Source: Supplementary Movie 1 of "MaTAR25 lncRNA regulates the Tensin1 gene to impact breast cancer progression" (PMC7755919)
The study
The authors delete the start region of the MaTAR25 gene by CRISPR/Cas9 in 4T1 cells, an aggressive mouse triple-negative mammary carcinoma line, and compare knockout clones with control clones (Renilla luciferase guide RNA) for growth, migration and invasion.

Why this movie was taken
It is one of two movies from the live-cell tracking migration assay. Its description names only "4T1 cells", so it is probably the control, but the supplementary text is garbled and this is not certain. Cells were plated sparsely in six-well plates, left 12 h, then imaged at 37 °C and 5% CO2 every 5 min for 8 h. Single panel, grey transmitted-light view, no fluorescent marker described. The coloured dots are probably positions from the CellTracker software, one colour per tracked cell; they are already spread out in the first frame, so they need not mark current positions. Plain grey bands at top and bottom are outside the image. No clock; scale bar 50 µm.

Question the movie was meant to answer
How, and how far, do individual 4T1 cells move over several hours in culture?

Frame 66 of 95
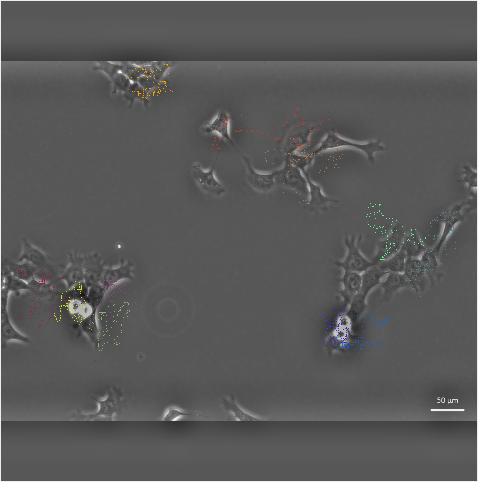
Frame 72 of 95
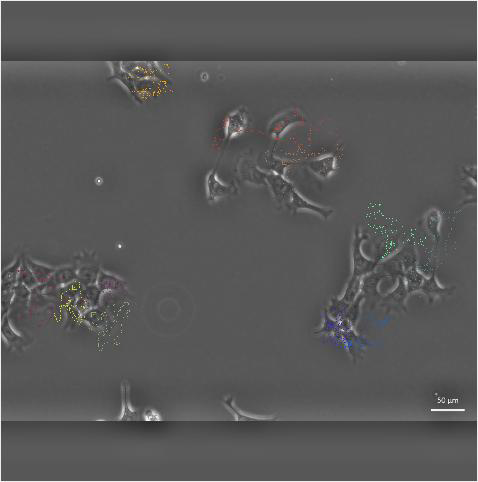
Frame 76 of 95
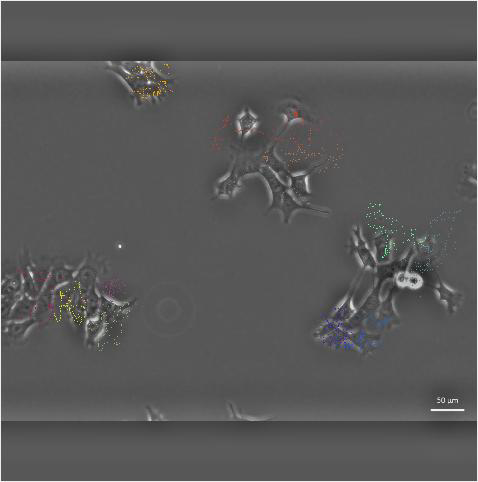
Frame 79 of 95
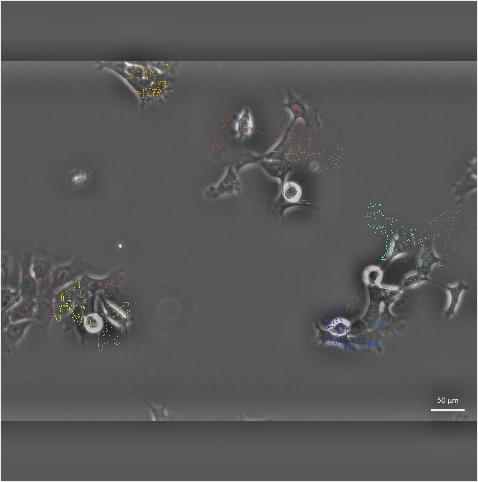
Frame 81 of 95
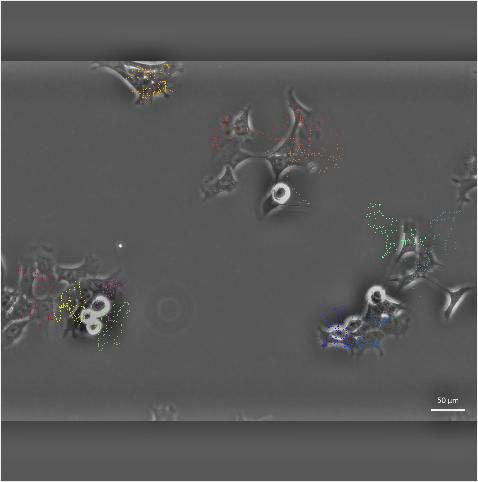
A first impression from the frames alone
About an hour after two divisions, cells round up again at almost the same two birthplaces. Seen: the lower cluster's far-end cell divides at frame 65 and a left-group cell at frame 66, and both pairs flatten. At frames 78-79 a bright rounded cell stands at or very near each birthplace, and by frame 81 each is replaced by several bright lobes. Established: a second mitosis about an hour after birth is not plausible for a normal mammalian cell. Inference: either undivided neighbours rounded there, or young daughters went through a second contraction or a failed or reversed separation. The second option would mean some events scored as mitosis are not. The similar delay at two sites is striking but could be chance.

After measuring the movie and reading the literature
Cells rounding near birthplaces were probably dividing neighbours
At both of the two places checked, the cell that seemed to ball up again about an hour after a division was most likely an older neighbour starting its own division, although elsewhere in the same film one probable newborn cell did ball up and flatten again without dividing.

The first reader saw two newborn pairs of 4T1 cells flatten and, about an hour later, a bright round cell standing near each birthplace. Both sequences are in the pixels (2 of 2). The match of place is close at the lower site (about 7 µm) and loose at the left (about 29 µm). Each round cell then gives two lobes, 75-80 minutes after the first division. The tests that would settle identity, a chromosome marker and a cell count, cannot be run on these images.

Of the reader's two explanations, neighbours fit better at both sites. At the lower site a separate cell with its own nucleus lies above the pair, contracts toward it at 74-76 leaving straight fibres, and rounds at 77 above cells that remain flat. At the left, once the static dots are masked, a flat body is visible beside a still bright daughter at 70-71 and can be followed into the round cell. The authors' own position marker makes the same journey from a cell outside the pair. The round cell is as large as the earlier mother.

Not everything agrees. The left body begins close to the right daughter. At the lower site the mother's marker is ambiguous at 77 and lost at 78-79, although by 81 it lies away from the dividing lobes.

More importantly, the rival behaviour exists in this movie. After two neighbouring cells divide at about frames 9-11, one cell leaves that small colony, retracts its tail, becomes fully round at 35-38 and respreads without dividing. Since every cell seen in that colony had just divided, it is probably a two-hour-old daughter. It measures 0.83 of a mother's diameter, near the 0.79 expected for half the volume, and does not split. The two disputed cells do split, and the one at the left measures 1.0. So the reader was right that a bright round 4T1 cell need not be in mitosis, but probably wrong to suspect it at these two sites. The cause of the 35-38 rounding is untested.

Timing gives no evidence of coupling: three close pairs against 1.8 expected by shuffling, P = 0.27, a weak test. In Movie 2, one isolated pair followed for 4.5 hours never rounds fully again.

The source paper uses the movies for migration distance. Mitotic rounding with retraction fibres (PMC7614879), look-alike rounding of non-dividing cells (PMC10165398) and correlated division times in lineages (PMC6299096) are published. Nothing substantial is left as new.

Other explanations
1. A daughter rounds again without mitosis: about 5% lower, 10% left. For: it happens elsewhere. Two neighbouring cells divide at about frames 9 and 11; a cell leaving that colony by a tether (19-27) retracts its tail (30-33), is fully round at 35-38 (about 2 h after birth) and respreads undivided at 39-44; a cell there also rounds at 55-58 and respreads. Its birth is inferred: all cells seen in that colony had just divided. Against here: traced to neighbours, mother-sized, and 2 of 2 split into two lobes, while the control did not.
2. Daughters fuse, round and split again: about 2% lower, 4% left. For: mother size and two lobes. Against: a separate contracting body at both sites; the Movie 2 pair (1 of 1) does not re-fuse.
3. A second mitosis an hour after birth: under 1%, established cell-cycle knowledge.
4. Frame artefact: repeats exist but rounding progresses over distinct frames 76-79.
5. Coupled timing between neighbours: not shown. 19 rounding episodes, 3 close-in-space-and-time pairs, 1.84 expected on shuffling, P = 0.27; weak test, and the 35-38 episode counted in it is not a division.

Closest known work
PMC7614879 (opened), nearest: mitotic cells round while tethered by retraction fibres and daughters respread along them; unlabelled bright-field MCF10A. Same sequence; differs in cell line and Ras induction.
PMC10165398 (opened): interphase HeLa cells that lose adhesion round up, leave fibres and superficially resemble mitotic cells. Same caution, and relevant to the 35-38 cell; differs because adhesion loss was induced by Accutase, not spontaneous.
PMC6299096 (opened): sister and cousin times to division correlate (0.73, 0.34) and proximity did not explain shared sister fates. Kinship is unknown here.
What is left as new: nothing of substance. The probable daughter at 35-38 is one example of rounding without division, a known kind; no match in 4T1 was sought beyond one search, which returned none.

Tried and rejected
My first draft said nothing in Movie 1 supported daughters rounding again; checking other newborn cells found the 35-38 case, and the probabilities were lowered. Size scripts in checks returned nothing because the white border broke hole-filling; fixed in a check. Ring fits on small lobes were unreliable. Automatic colour search missed most grey-green marker positions, so that track was read by eye; purple candidates in a check include static dots. The left kymograph is not decisive. The shuffle test used cut-offs chosen after seeing the data and mixes divisions with non-dividing roundings.

